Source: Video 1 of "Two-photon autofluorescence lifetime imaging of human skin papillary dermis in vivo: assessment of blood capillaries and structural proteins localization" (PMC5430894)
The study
The authors image the upper (papillary) dermis of healthy human volunteers without cutting or staining the skin, at the fingernail bed and the inner forearm, to study the capillaries and the tissue around them. Most of the work uses two-photon fluorescence lifetime imaging; confocal laser scanning microscopy was done first to characterise the structures.

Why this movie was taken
It belongs to that first step. It shows the fingernail bed, where capillaries lie parallel to the skin surface and can be inspected along their length. It is a single greyscale panel from a confocal microscope in reflectance mode (785 nm laser). There is no dye or label; brightness is light reflected back by the tissue. The printed label gives a relative depth of 220.98 µm, laser power of 1.3 mW and a stage position. Frame interval and scale are not stated.

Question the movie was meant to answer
What structures can be made out in the living nail bed by reflected light alone, and what, if anything, moves or changes in them over time?

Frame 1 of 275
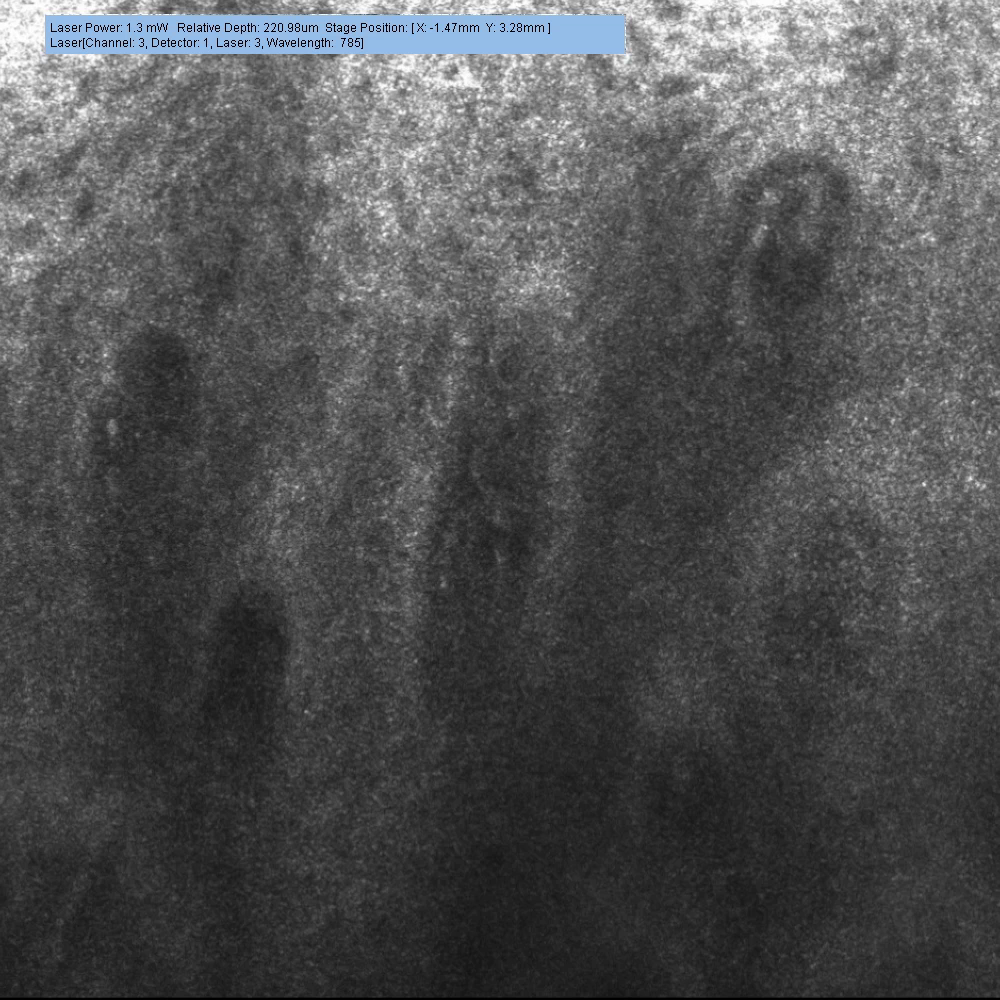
The living nail bed feeds its epidermis from capillary loops held in dermal papillae, finger-like projections of loose collagen-rich dermis. In most skin these loops stand upright; here they lie along the surface, so a single optical section can follow a vessel lengthwise. In a typical loop, an arteriolar limb carries red cells to a hairpin bend and a venular limb returns them, while oxygen and nutrients cross the thin endothelium. Nothing is stained: keratinocytes, collagen fibres and blood cells are distinguished only by how strongly they scatter light back, and plasma scatters little.

Several weakly reflecting, elongated compartments with rounded ends run side by side through brighter tissue, probably papillae with their vessels, bordered by epidermis. One ends in a weakly reflecting arch around a brighter core. The arch could be a capillary bend, or only the rim of a papilla whose capillary lies inside it. Small bright spots along the arch's inner side could be blood cells in such a vessel, or fixed collagen. The tissue reflects less toward the opposite end of the papillae, perhaps because the section is oblique and passes deeper there.

One frame cannot show perfusion. The test is whether reflective particles travel along the loops while the surrounding matrix stays put.

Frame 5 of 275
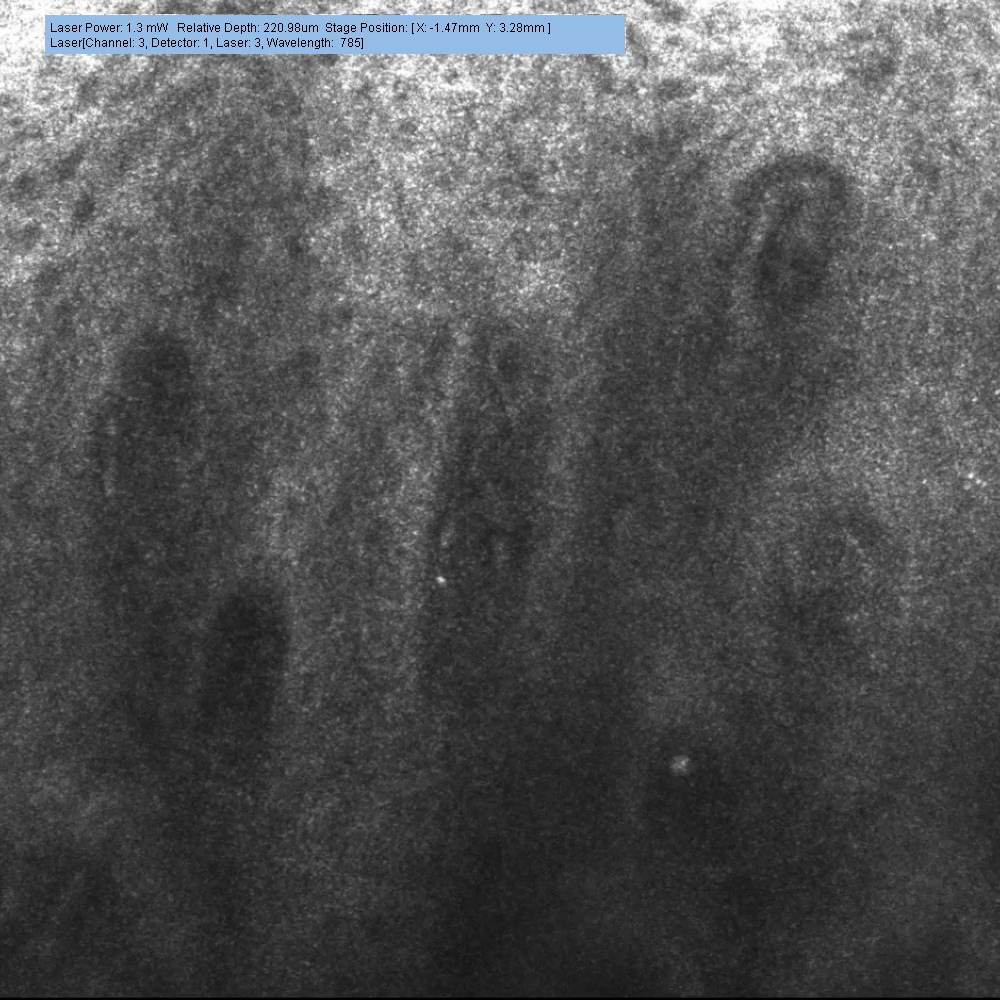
The papillae hold their shape and spacing, and no reflective particle can yet be followed along a loop, so perfusion remains unproven. The change is in which small scatterers show. A compact reflector emerges inside a weakly reflecting compartment in the deeper-looking region, faint at first and brighter in each successive frame without moving. A smaller one appears later at the margin of the central papilla and also stays put. Freely flowing red cells would more likely change position between frames, so these may be a leukocyte held against a vessel wall, a fixed structure, or cells crossing the optical section at one point.

Over the same interval, the separate spots inside the arch give way to a smoother streak along the inner edge of one limb, and a spot in a neighbouring papilla fades. The streak could be a vessel wall coming into view or a capillary filling with scattering cells. A slight shift of the living finger in depth, through pulse or small movements, could contribute. However, the tissue barely moves sideways and the clearest changes lie inside or along papillae, which leaves moving blood contents at least as likely.

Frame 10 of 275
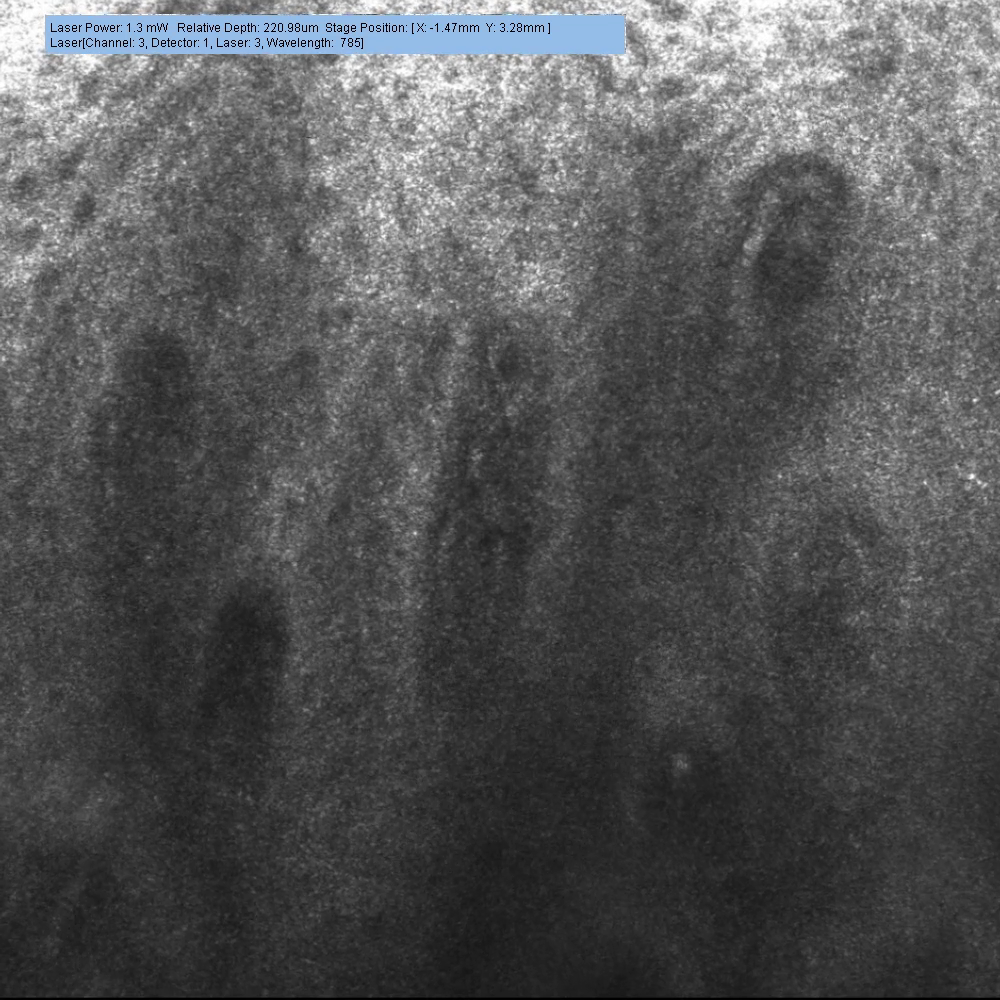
The reflectors that change lie in or along the papillae while the surrounding tissue holds still, which makes moving blood contents more likely, though flow is still not demonstrated. Along the arch, the smooth streak becomes patchier, then a brighter, elongated reflector appears abruptly lower on the same limb and stays nearly in place for the next few frames. It could be one or more blood cells lingering in the limb, or wall coming into focus. The small reflector at the central papilla's margin vanishes within two frames, a faint spot comes and goes in a neighbouring papilla, and new spots appear inside the central one. The compact deeper reflector dims without moving, as a slowly tilting or sinking cell might.

The epidermal texture and the spots outside the papillae barely alter, so a depth shift explains little of this. No reflector can be followed from place to place; cells may pass too quickly for this frame rate, the more so because successive frames are often near-repeats of each other.

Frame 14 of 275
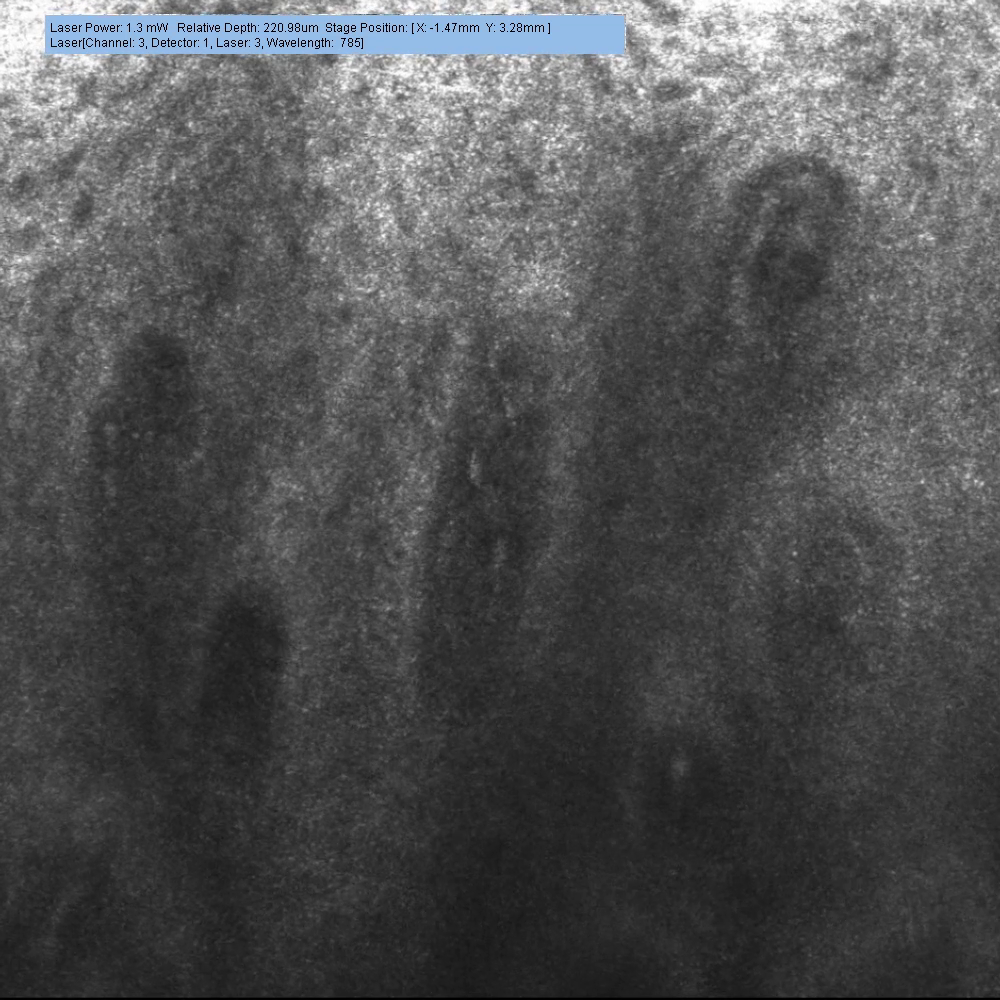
The arch now separates a lasting component from a passing one. The bright elongated reflector in its limb persists for one more frame, then dims, leaving a thin streak along the inner edge. That streak probably belongs to the vessel wall or collagen beside it, while the brighter reflector may have been blood cells that lingered and moved on.

In the central papilla, the faint inner spots fade, then a sharper, elongated reflector appears within a single frame, aligned with the papilla's long axis, with a weaker one farther along. A red cell or short group of cells squeezed into a capillary would take that shape, although motion during the scan could also stretch it. The deeper compact reflector stays put, faint, as expected of something held or fixed.

Bright spots in the tissue outside the papillae also weaken, so a small depth shift deserves more weight than I gave it last time. Perfusion is still not shown, because no reflector has been tracked along a vessel.

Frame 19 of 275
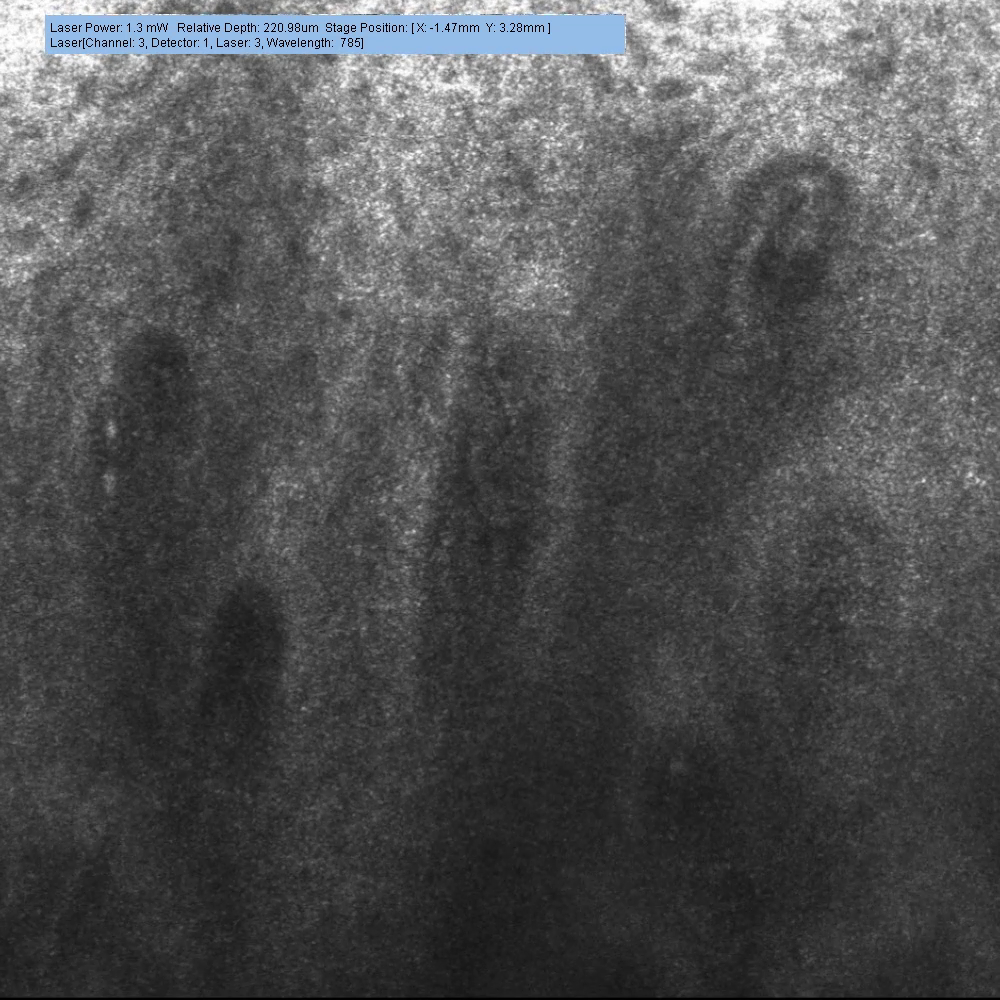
Reflectors inside separate papillae change on their own schedules, as would be expected if each capillary loop carried its own contents. In the central papilla, the elongated reflector holds its place for one more frame, thins, and is gone two frames later, leaving at most a faint curved line that may be vessel wall. As it fades, two spots along one side of a neighbouring papilla brighten and stay put for three frames. Inside the bend of the arch, reflectors near the apex sharpen last.

The surrounding epidermal texture barely alters, which favours changing blood contents, probably cells that pause or pass in and out of the optical section. A slight tilt of the finger could still bring some sites into focus while losing others, and the two stationary spots could be wall or collagen.

The deeper compact reflector nearly vanishes, then faintly returns at the same site, which fits a held or fixed structure drifting through focus better than a cell leaving. No reflector travels along a vessel, so perfusion remains unproven.

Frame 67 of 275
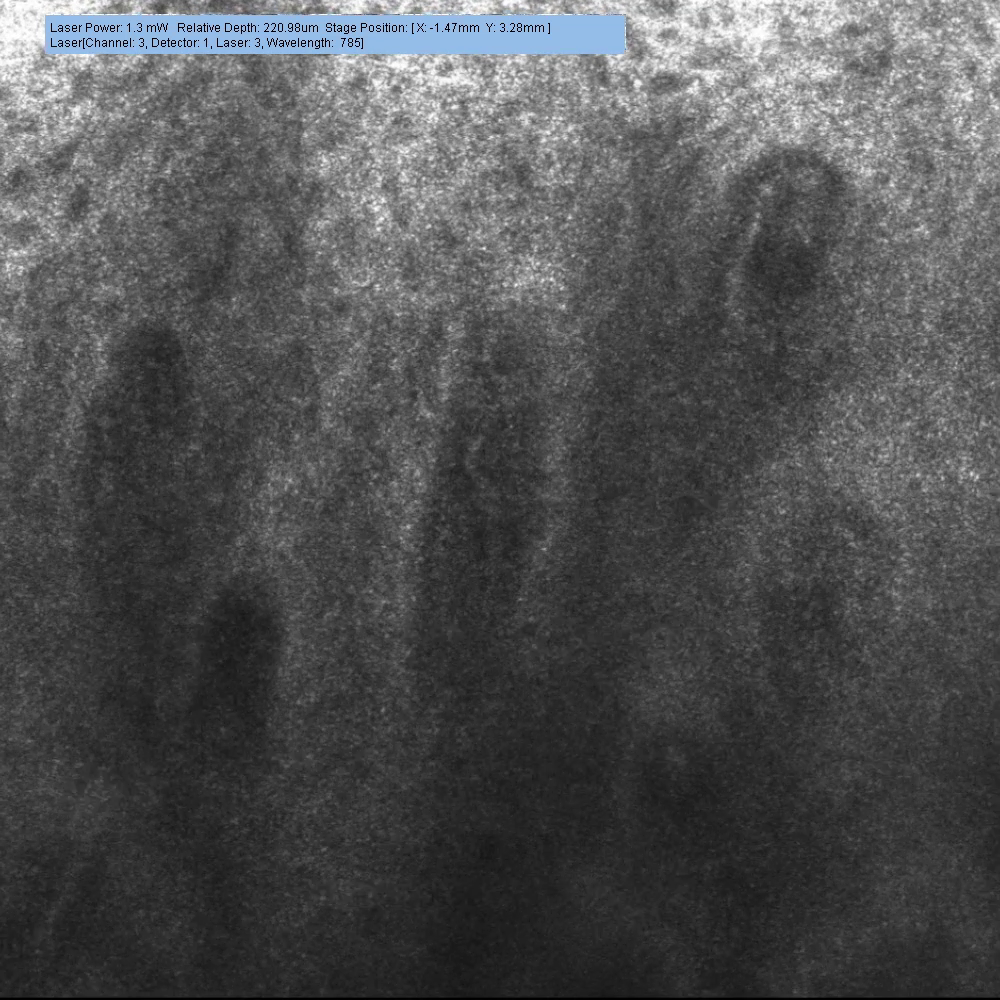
The capillary loops keep their architecture while their reflective contents keep turning over, most likely blood cells repeatedly using the same narrow channels. In the central papilla, the curved line persists and one bend of it flares at least three times, each flare lasting only a few frames and at irregular spacing. A compact reflector then appears farther down near the end. It could be a cell that has advanced, but a dim gap separates the sites and a weak spot had shown there earlier, so direction cannot be read.

In the arch, the thin inner streak persists while compact reflectors flare on it at different levels, first high on the limb, then lower, then between the two, without one that can be followed.

The whole field, epidermis included, also dims briefly about every 18 frames, near frames 33, 51 and 67. So regular a beat suggests the arterial pulse lifting the tissue through focus, though the frame interval is unknown and the instrument could contribute. The bend's flares do not keep that timing.

The paired spots beside the neighbouring papilla have gone by the end, which weakens wall or collagen there. The deeper reflector flares strongly once more and ends faint, always at one site, as a held cell would, or successive cells crossing the section there. The papillae have shifted slightly together.

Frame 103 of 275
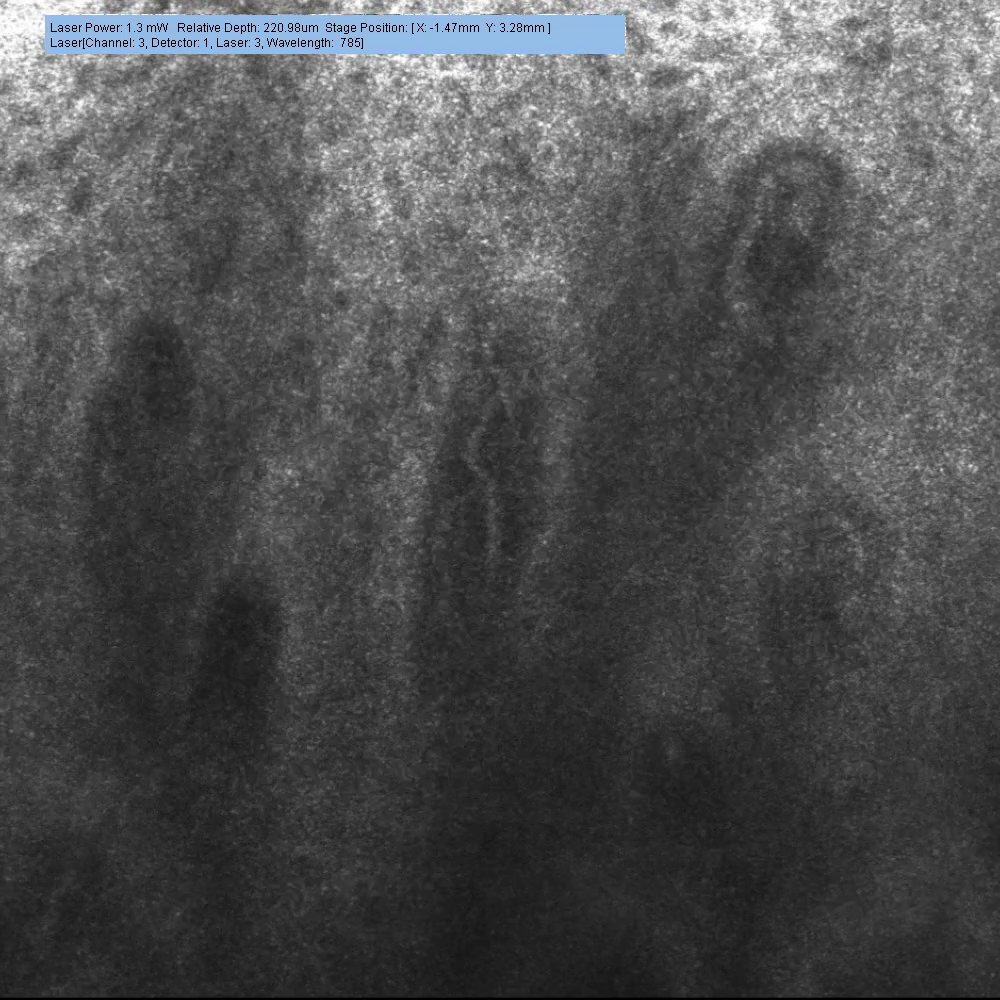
The central papilla now reveals a continuous winding track along its long axis, probably the border or lumen of its capillary. What was a short curved line reaches well down the papilla, including the region where a compact reflector appeared earlier. This weakens my earlier idea of a cell advancing there, since both reflectors may have been parts of one lasting structure.

The upper track is distinct once, fades, then returns on the same path with its lower extension. The field dims again near frames 85 and 103, still about 18 frames apart, and the track is clear around both. That coincidence suits a structure carried through the optical section by the pulse, though a capillary refilling with blood cells on each beat would retrace the same path too. The arch's streak tends to be stronger while the central track is faint, so either the tissue tilts or the two loops fill independently.

A bright spot on the papilla's margin lasts only briefly, as a passing cell might, and the lower part of the track flares on its own at other moments. The deeper reflector still flickers in place. The papillae keep their layout, and no direction of flow can be read.

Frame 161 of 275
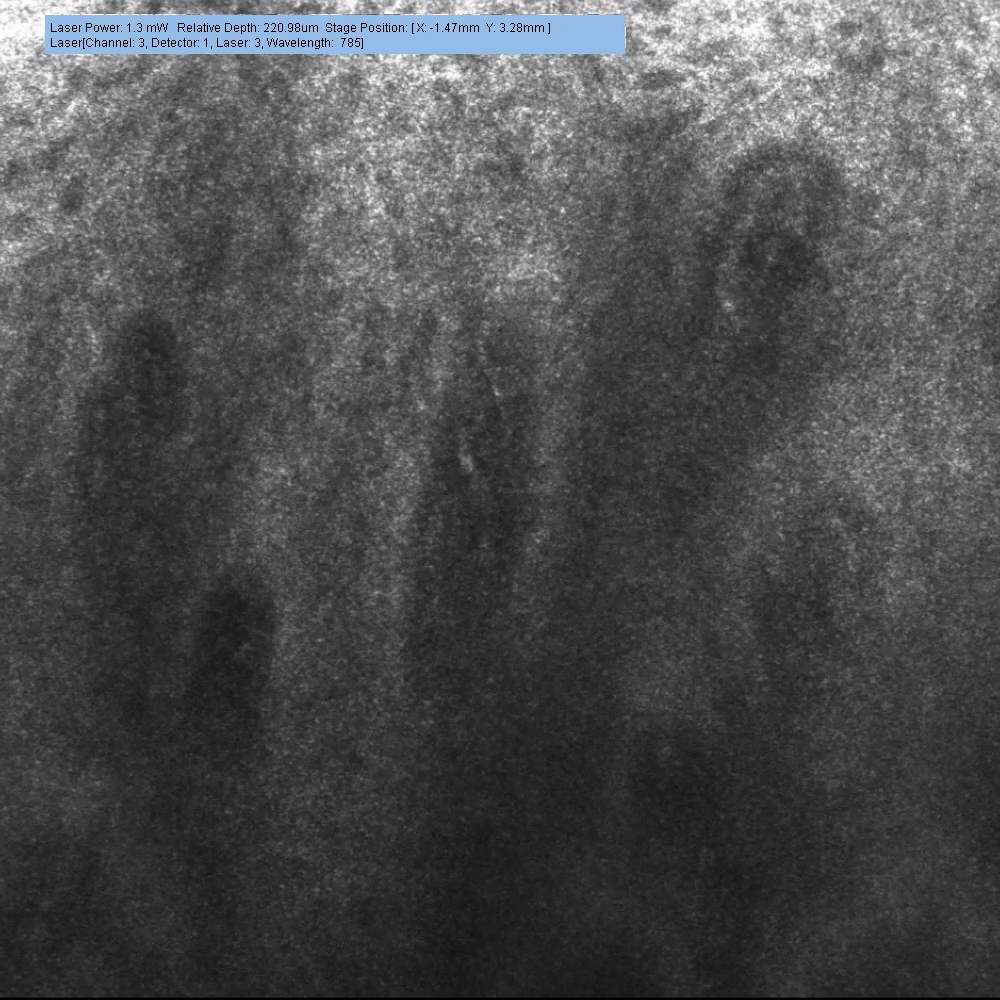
The central capillary keeps one path while the reflective material along it breaks up and re-forms, as expected if blood cells or plasma gaps intermittently occupy a fixed channel. Its sharpest bend flares about six times, briefly and at uneven intervals, sometimes as a compact reflector and sometimes as a short line, once with a separate patch farther down. Cells might linger at the curve, but a curved wall tilting toward the beam would also flash repeatedly in one place. The fine, straight line nearer the papilla's tip returns in nearly the same position, which suits vessel border or a collagen fibre better than a passing cell.

The field still dims about every 18 frames, near 121, 141 and 159, while several of the bend's flares fall between those beats. A pulse moving the tissue through focus therefore cannot be their only cause. The arch's streak rises and falls with no consistent relation to the bend, as independent filling would allow, and a spot in another papilla flares twice on its own.

All the papillae slide back a little toward their bases until about frame 140, then turn and move toward their tips. They keep their layout, and no reflector can be followed along a vessel, so flow remains inferred.

